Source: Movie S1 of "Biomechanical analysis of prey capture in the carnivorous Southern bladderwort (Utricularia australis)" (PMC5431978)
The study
The authors film the underwater bladder traps of the carnivorous Southern bladderwort, Utricularia australis, together with a small planktonic crustacean from its habitat, Ceriodaphnia dubia, to relate movements of trap and animal. A trap is a hollow bladder with flexible side walls; its entrance is closed by a trapdoor bearing trigger hairs, and antennae and bristles surround the entrance.

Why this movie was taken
It is the first of 14 recordings of one trap and one animal. A single trap on a cut leaf fragment was glued to a hollow needle in a water-filled cuvette and live animals were added. Single panel, side view, greyscale transmitted or reflected light (not stated which) through a stereo microscope; no stain or marker. Recorded at 10,000 frames per second (0.1 ms per frame; 114 frames, about 11 ms), intended playback 10 frames per second. No clock or scale bar; the animal is about 0.46 mm long and 0.29 mm thick, the trap entrance about 0.53 mm high. The paper's figures show entrances facing left; the movie's orientation may differ.

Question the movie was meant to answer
How do the animal, the trapdoor and the whole trap move during an encounter, and how fast?

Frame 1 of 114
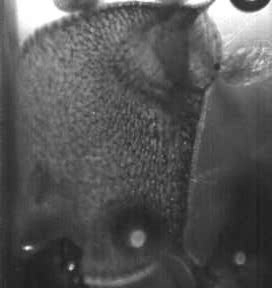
The system is a suction trap meeting its prey. Two-layered, elastic side walls enclose a water-filled lumen, and a flexible door rests on a threshold at the entrance. In Utricularia generally, glands slowly pump water out, so the lumen falls below ambient pressure and the walls bend inward, storing elastic energy. The closed door bulges outward and resists that pressure. When its trigger hairs are touched, it is thought to buckle inward, and the recoiling walls draw in water and prey. Filming at 0.1 ms per frame should separate door, wall and animal movements, showing their order and speed.

The trap now appears closed and probably set. Its cell-patterned side wall occupies most of the view, a translucent dome juts out at the entrance, and a dark band runs just inside the dome from the upper attachment to the lower rim. In traps of the U. vulgaris type the entrance is a short tube with the door standing upright on the threshold (PMC5608911). The dome is therefore probably the flank of that tube, and the band probably the door seen through it, although a door bulging out to the dome's edge could look similar. The pale, textured body just outside is plausibly Ceriodaphnia, about as thick as expected against the entrance. The dark spot over the dome's lower margin may be its compound eye, which would put its head in the mouth of the entrance, with the eye still some 0.15 mm from the band. One frame cannot establish contact with a trigger hair, and this side view cannot measure how far the walls are drawn in, so readiness to fire is inferred.

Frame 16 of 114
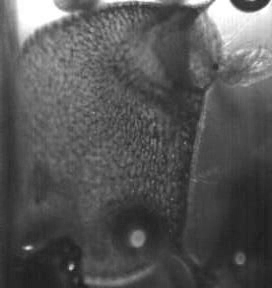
The trap stays closed over these 1.5 ms while the presumed Ceriodaphnia edges into its entrance. The door's dark band, the flank of the entrance and the side wall's cell pattern all hold still, so the lumen is not visibly filling and any stored elastic energy remains largely unreleased.

The dark spot, probably the animal's eye, creeps inward through the mouth of the entrance by about 12 µm, scaled from the entrance height, mostly in the first half of the interval, and the pale body behind it shifts only slightly. That is roughly 8 mm/s, a pace swimming or drift could explain, and far below the suction speeds of up to about 1.5 m/s measured in U. inflata traps (PMC4717191).

The animal's eye is still well outside the door, but its head and appendages are probably reaching toward the lower door, where trigger hairs usually sit. No hair deflection can be resolved, and the closed door shows no dent, so triggering has either not happened or is still without visible effect.

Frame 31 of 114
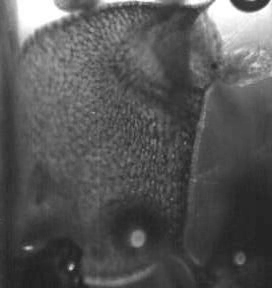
The trap is still closed 3 ms into the recording, and *Ceriodaphnia* is still doing the moving. Its presumed eye has advanced only another 7 to 8 µm through the mouth of the entrance, averaging about 5 mm/s, and in the last few tenths of a millisecond it begins to rise. The pale body follows slightly. This slow creep, without a sudden acceleration, fits the animal's own swimming or leftover momentum better than suction, which should speed prey up abruptly.

The door's dark band keeps both its edges, and the side wall's cell pattern stays in place, so neither door inversion nor wall recoil is visible. In other *Utricularia* traps, the door opens in less than half a millisecond once triggered (PMC4717191). The closed door here therefore suggests that any contact so far has not pushed it past its buckling threshold. Trigger-hair bending remains unresolved, because the animal hides the space in front of the lower door.

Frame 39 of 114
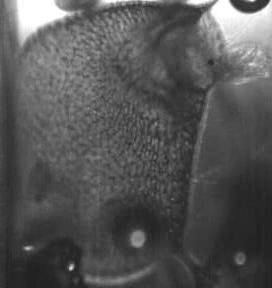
The trap has now fired. At about 3.4 ms the lumen-side face of the door's dark band begins to bulge inward, first at mid to lower height, level with the animal's head. Over the next 0.4 ms the bulge deepens and its front sweeps inward and upward, becoming a dark arch that hangs from the upper attachment. This is how a convex door would look as it snaps concave and then swings open, having lost its resistance to the pressure difference. In traps of this type the trigger hairs insert on the lower middle of the door (PMC4717191), and curvature inversion precedes opening (PMC5608911).

*Ceriodaphnia* quickens only slightly beforehand, its presumed eye rising at about 20 mm/s. Once the bulge shows, the eye moves inward and upward by roughly 25 µm in 0.3 ms, reaching near 0.1 m/s, so inflowing water is probably beginning to carry it. The entrance rim starts outward within 0.1 to 0.2 ms of the first bulge, and the side wall's cell pattern begins to spread along the entrance-to-back axis, so the walls recoil almost as soon as the door gives way.

The domed outline of the entrance survives while the inner front retreats, as expected of the entrance's fixed flank. The animal's push plausibly triggered the trap, but no hair contact is resolved.

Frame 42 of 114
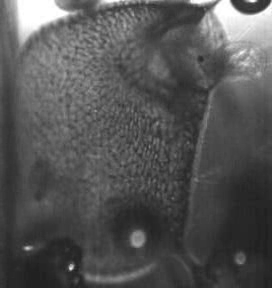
The open trap is now sucking *Ceriodaphnia* in head first, and the suction is still building. The animal's eye travels roughly 70 µm farther through the entrance in 0.3 ms. Its speed climbs from about 0.15 m/s to nearly 0.4 m/s, an acceleration on the order of 1,000 m/s², or about 100 g. Muscle-driven swimming could hardly produce this, so the inflow is probably dragging the animal. Its pale hind part, still outside, lags with only about 30 to 45 µm, so the head, nearest the open door, is pulled hardest and the body is probably being drawn out straight.

The door's dark arch remains swept back beneath the upper attachment and broadens slightly, consistent with the door being held aside while water enters. The entrance end moves outward by roughly 10 to 20 µm against the incoming animal. The trap is tilting by a fraction of a degree, and the side wall's cell pattern spreads by more than half a percent between entrance and back. The spreading fits a concave side wall flattening as the lumen fills, although most side-wall movement would be along the viewing axis.

The entrance flank moves out with the rim while the eye moves in, so they are separate structures.

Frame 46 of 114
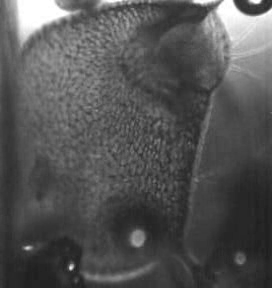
The trap swallows *Ceriodaphnia* in this 0.4 ms, as suction approaches its fastest. Its eye races inward at about 0.5, then 0.7 m/s, and is lost behind the darkening wall within another 0.1 ms. The pale hind body then clears the outer edge of the entrance at about 1 m/s or more in a single frame. Since the rear was still well outside at the start, flow through the open door is probably carrying the whole body, far faster than it can swim.

The bright patch inside the entrance finally darkens, probably because the animal now lies there. The rounded inner contour above it keeps the outline of the arch formed at firing, so it is probably the door, still swept aside. The entrance end moves outward by another 10 to 15 µm while the base stays put. This combines a slight tilt of the trap with a further spread of the side wall's cell pattern, by about one percent, which fits continuing recoil.

The animal's passage exposes stiff hairs still pointing outward. They are probably entrance bristles, because trigger hairs would be carried inward on the open door.

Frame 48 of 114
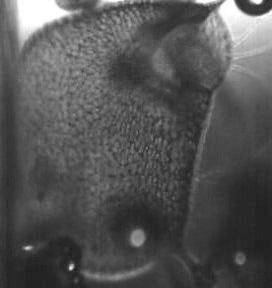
The trap has carried *Ceriodaphnia* past its entrance and into the lumen, and water is probably still rushing in behind it. A diffuse dark body, most likely the animal blurred behind the translucent wall, moves deeper through both 0.1 ms steps. Its leading edge advances roughly 0.14 mm in the first step and 0.11 mm in the second, so it travels at about 1.4 and then 1.1 m/s. These are the highest speeds yet, and the drop suggests the flow is just past its peak, although the soft outline limits precision. Its own swimming cannot be told from being carried, but could not approach this speed.

The bright patch inside the entrance returns as the animal passes, opening a gap between it and the entrance. The rounded inner contour beside that gap stays behind in the same shape as before the animal passed, so it is probably the door, still held open by the inflow.

The entrance flank advances about another 10 µm and the side wall's cell pattern keeps spreading, consistent with the walls still recoiling and the lumen filling.

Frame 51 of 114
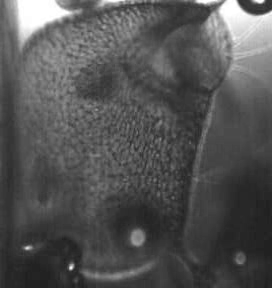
Water rushing into the trap, together with the animal's own momentum, is probably carrying *Ceriodaphnia* across the lumen. The leading edge of its dark body moves about 0.2 mm deeper behind the translucent wall in 0.3 ms, slowing from roughly 0.8 to 0.6 m/s, so the animal has begun to lose speed. Its path also bends toward the trap's lower half, as if the incoming jet is being turned inside the closed bladder. In U. inflata, prey is known to rotate and loop inside the trap in the suction-induced swirl (PMC4717191), but the water itself is invisible here.

As the animal moves away, it uncovers a small dark feature at the end of a diagonal band leading back to the lower entrance. This stood there before the trap fired, so it is probably part of the threshold or of the wall beside it rather than a trailing limb. The door's arch under the upper attachment remains swept back, so the entrance is still open.

The entrance flank advances only about 5 µm, but the side wall's cell pattern is still spreading, so filling continues through the side walls.

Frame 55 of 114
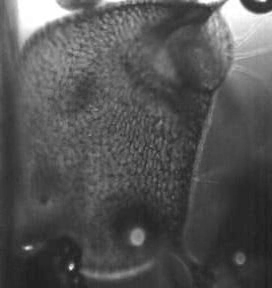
The trap's inflow is probably running down, because *Ceriodaphnia* now brakes sharply inside the lumen. Its dark body covers only about 0.1 mm in 0.4 ms. The leading edge slows from roughly 0.5 m/s in the first 0.1 ms until it almost stops, while the body as a whole still moves at about 0.2 m/s and curves toward the trap's lower half. It slows with about 0.3 mm left before the back wall, so drag from slowing water explains this better than a crash there, although contact with a side wall would be hidden along the viewing axis.

In the later steps the silhouette narrows and its long axis swings, which suggests that the animal is turning or moving in depth within the recirculating water. Loss of contrast behind the wall could also narrow it, so the final speed is uncertain.

The entrance flank moves outward by only about 6 µm, but the side wall's cell pattern spreads by another half percent between entrance and back, so the walls are still recoiling, though more slowly. The door's arch stays swept back beneath the upper attachment. The door is still open, and water is probably still entering.

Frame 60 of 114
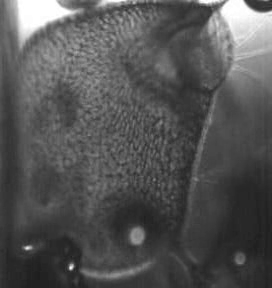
The trap's residual inflow is probably circulating inside the bladder and turning *Ceriodaphnia* as it carries it. The dark body still moves deeper and toward the lower half, covering about 0.15 mm in 0.5 ms, near 0.3 m/s. The sharp braking has thus given way to a steady glide, if anything slightly faster than at the end of the braking, as expected if the animal has been caught up by turning water.

Its long axis swings by roughly 35 to 40° in the same rotational sense as its curving path. That suggests a swirl, although a glancing touch on a side wall could also spin it; limb strokes seem unlikely to do so this quickly. The silhouette darkens again midway, which supports turning or moving in depth as the cause of its earlier narrowing. A pale spot at its lower tip appears and fades, possibly light from the carapace or a touched wall.

The entrance flank has reached its outermost position and hardly moves, but the side wall's cell pattern spreads by a further half percent or so, so the lumen is probably still filling sideways. The door's arch stays swept back, so the entrance remains open.

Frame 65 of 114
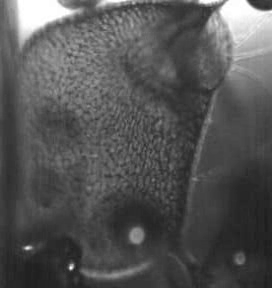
The trap's residual swirl probably keeps carrying and turning *Ceriodaphnia*. The animal's blurred body moves about 0.12 mm farther toward the trap's lower half, at roughly 0.25 m/s, easing below 0.2 m/s in the last step. Its long axis turns by another 40° or so, continuing the rotation in the same sense as its curving path. This supports recirculating flow over a single knock, though a brush against the hidden side wall could still contribute.

The door meanwhile starts to close. The dark arch under the upper attachment, swept back for some 2 ms, thins and pales, and its curved lower margin straightens and draws back toward the entrance. With little inflow left to hold it aside, the door's elasticity could return it to its convex rest shape. The overlapping entrance structures prevent me from confirming a seal.

The side wall's cell pattern still spreads slightly, by about a quarter of a percent, while the entrance end has just begun to edge back inward. The door thus begins to return before the lumen has quite finished filling, as also reported from high-speed recordings of other suction events (PMC4717191).

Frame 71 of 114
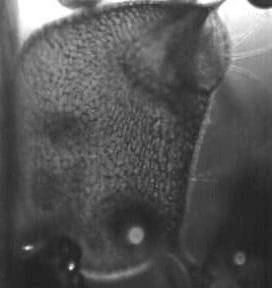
The trap is closing its door behind *Ceriodaphnia* as the inflow fades. The dark fold that had reached inward from the upper attachment merges, over about 0.4 ms, into a nearly straight band just behind the entrance, and the lumen beside it brightens. With little flow pushing it inward, the door's own elasticity could restore its closed shape, but a watertight seal against the threshold cannot be seen.

The side wall's cell pattern stops spreading at about 6.8 ms and holds its new spacing, so filling has probably ended. The entrance end also swings back by roughly 15 µm, undoing part of its earlier outward movement, while the base shifts less. The cell pattern turns as a whole by about a third of a degree, so the trap is tilting back. An elastic rebound on its mount fits better than renewed emptying, since the wall stays spread and gland pumping is far too slow.

The animal drifts only about 40 µm, below 0.1 m/s on average, now downward and slightly back toward the entrance side. Its long axis keeps turning in the same sense, so both motions continue its curved path, consistent with a weakening swirl.

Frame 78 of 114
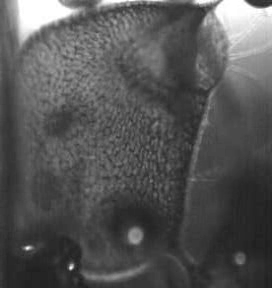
The door is probably settling into its closed position while the trap body is still swinging back. Behind the entrance flank, the blurred margin sharpens, mostly by 0.5 ms, into a smooth edge running from the upper attachment toward the lower rim, bounding a bright lens-shaped region. Dark band and bright lens now lie much as they did before firing, which fits a convex door standing in the entrance again. Only the lowest part, near the threshold, is still filling in, and a seal is unproven.

The entrance end retreats roughly another 10 to 15 µm, near 0.02 m/s, while the base moves less. The cell pattern rotates back by about half a degree without losing its spread, so the trap is tilting as a unit, probably as a damped elastic rebound on its mount, rather than contracting.

*Ceriodaphnia* drifts about 40 µm toward the trap's upper half, and its silhouette turns oblique. After going inward, down and then back toward the entrance side, this rise closes a small loop, and the body has turned in the same sense throughout. That supports one decaying swirl, although a wall touch or turning in depth could contribute. No limb movement is resolved.

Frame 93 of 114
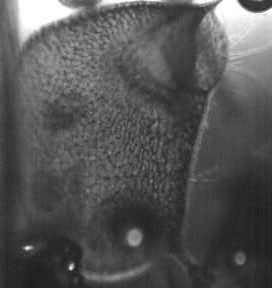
The capture is essentially over, and the trap is putting its entrance back in order with *Ceriodaphnia* inside. The last part of the door's dark band, beside the threshold, settles by about 8 ms, and the lens-shaped region keeps its smooth inner edge, which supports a door back in place, although a seal still cannot be seen.

Soon afterwards, from about 8.4 to 9 ms, a fine hair comes into view just outside the lower entrance and swings down by some 70 µm before stopping, while another opens upward beside the standing bristles. Neither was visible while the door was open. They are probably trigger hairs springing out: in related traps these hairs collapse as the door moves and regain their orientation once it has closed (PMC5608911). Bristles released by the slackening flow could look alike.

The entrance end retreats only about another 5 µm in 1.5 ms, several times slower than before, so the rebound is damping out.

The animal drifts roughly 40 µm farther toward the trap's upper half, near 0.03 m/s, and its silhouette becomes broader and more diffuse. With the wall nearly still, decaying eddies are likely, but at this speed its own swimming can no longer be excluded; no limb stroke is resolved.

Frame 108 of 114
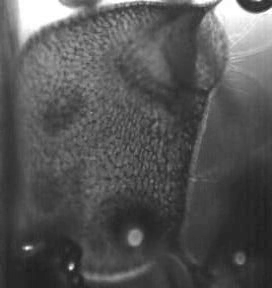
The trap has essentially settled, and *Ceriodaphnia* is now slowly turning inside it rather than travelling. In 1.5 ms the animal's centre shifts by perhaps 10 to 15 µm, so its drift toward the trap's upper half has nearly stopped. Its silhouette lengthens and swings by roughly 10°, with the end nearer the back wall dipping while the other end rises, in the same sense as its earlier turning.

Rotation with so little translation fits a weak leftover eddy or residual spin being damped by water viscosity. A wall touch or the animal's own limb strokes could also do it at this speed, about 0.02 m/s at its ends. Neither is resolved, and its faint outline tells us nothing about its condition.

The entrance end moves by no more than 1 to 2 µm, and the fine hairs outside it hold their new posture. The lens-shaped region at the entrance keeps its smooth inner edge, which supports a door resting closed, though not proof of a seal. The side wall's cell pattern also keeps its wider spacing, so the wall stays in its expanded shape. Resetting by water pumping would be far too slow to see here.

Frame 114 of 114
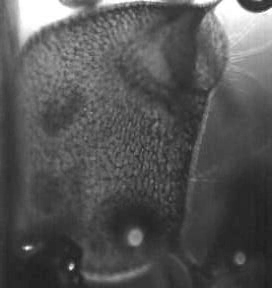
The trap is now mechanically quiet, with *Ceriodaphnia* held in its lumen. Over this last 0.6 ms the entrance, outline and side wall show no movement beyond frame-to-frame flicker, so the rebound has damped out. The smooth inner edge at the entrance persists, as expected of a closed door, though a seal remains unproven.

The animal stays oblique, and its turning has nearly stopped. Its silhouette shifts by perhaps 10 µm at most, while its lower flank grows slightly more distinct, possibly through a small roll or movement in depth. Viscosity has probably damped most of the leftover swirl. No limb strokes are resolved, so its condition is unknown.

Overall, the animal crept in at millimetres per second, was swallowed within about 1.1 ms of the first visible buckling at up to roughly 1.4 m/s, and looped once inside. The door stayed open for some 2 ms and appeared back in place about 4 to 4.5 ms after firing. In U. vulgaris, pumping out water to reset takes about 15 to 30 minutes (PMC4717191), far beyond this movie.

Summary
The bladderwort trap works as an elastic suction pump. Earlier water pumping by glands (known from other work) bends the walls inward, and the closed door holds the pressure difference. For about 3.4 ms the trap stayed still while *Ceriodaphnia* crept head first into the entrance at several millimetres per second. At about 3.4 ms the door began to bulge inward at mid to lower height, level with the animal's head, and by about 3.9 ms it had swung up into an arch under its upper attachment. The animal accelerated at roughly 1,000 m/s² and was swallowed by about 4.5 ms, reaching roughly 1.4 m/s. Meanwhile the side wall's cell pattern spread by 4 to 5% between entrance and back, as expected of a concave wall flattening while the lumen fills, and the trap tilted by about 2.5°.

From about 4.7 ms the animal slowed, braked well short of the back wall, then looped and turned in one rotational sense, probably in a decaying swirl. The door began to close at about 6 ms and appeared back in place by about 7.7 to 8 ms. Fine hairs, probably trigger hairs, then swung out at the lower entrance. The trap tilted partly back and was still by about 11 ms, with the animal inside and its condition unknown.

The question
The movie answers much of it. The animal's movement is clearest: slow approach (frames 1–35), suction in about 1 ms (frames 36–46), peak speed and slowing (frames 46–51), braking (frames 51–55), then looping and turning (frames 55–114). Its peak speed was roughly 1.4 m/s, within scaling and blur errors.

The door buckled and opened within about 0.5 ms (frames 35–40), stayed open for about 2 ms (frames 40–60) and closed over the next 2 ms (frames 61–80). Overlapping structures hide its exact shape and seal, and no trigger-hair contact before firing is resolved.

The trap as a whole moved in two ways. Its side wall spread until about 6.5 to 6.8 ms and stayed spread. Its entrance end moved outward by roughly 50–75 µm by frame 58, then partly returned (frames 62–85) as the trap tilted back. Side-wall bulging along the viewing axis cannot be measured directly.

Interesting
First, the animal braked with about 0.3 mm to spare and then travelled round a small loop while its body turned by about half a revolution in the same sense. Swirling inflow may dissipate its momentum before it reaches the back wall and carry it away from the entrance; looping prey is known from U. inflata (PMC4717191). I am fairly sure of the loop, less of the cause, since a side wall could have been touched. Tracer particles and a second camera would test this.

Second, the entrance end finished roughly 20–40 µm outside its starting position. The cell pattern separates two causes: its spread stayed almost complete, a lasting shape change from filling, whereas the tilt fell back by nearly half, as a rebound on the mount would. Firing traps on stiffer mounts, viewed from above, would confirm this.

Third, the door began to close while the side wall was still slightly spreading and the animal still moving. Fast elastic closure might prevent escape before the water comes to rest, and closure before full inflation has been reported from other recordings (PMC4717191). This is tentative because the seal is hidden. Front-view filming with dye, comparing empty and prey-triggered firings, could show when flow stops.

Fourth, the fine hairs swung out only after the door had settled. If they are trigger hairs, they regain their posture within about 1 ms of closure, long before the trap could fire again. Their identity is probable, not proven; filming the entrance from the front would settle it.

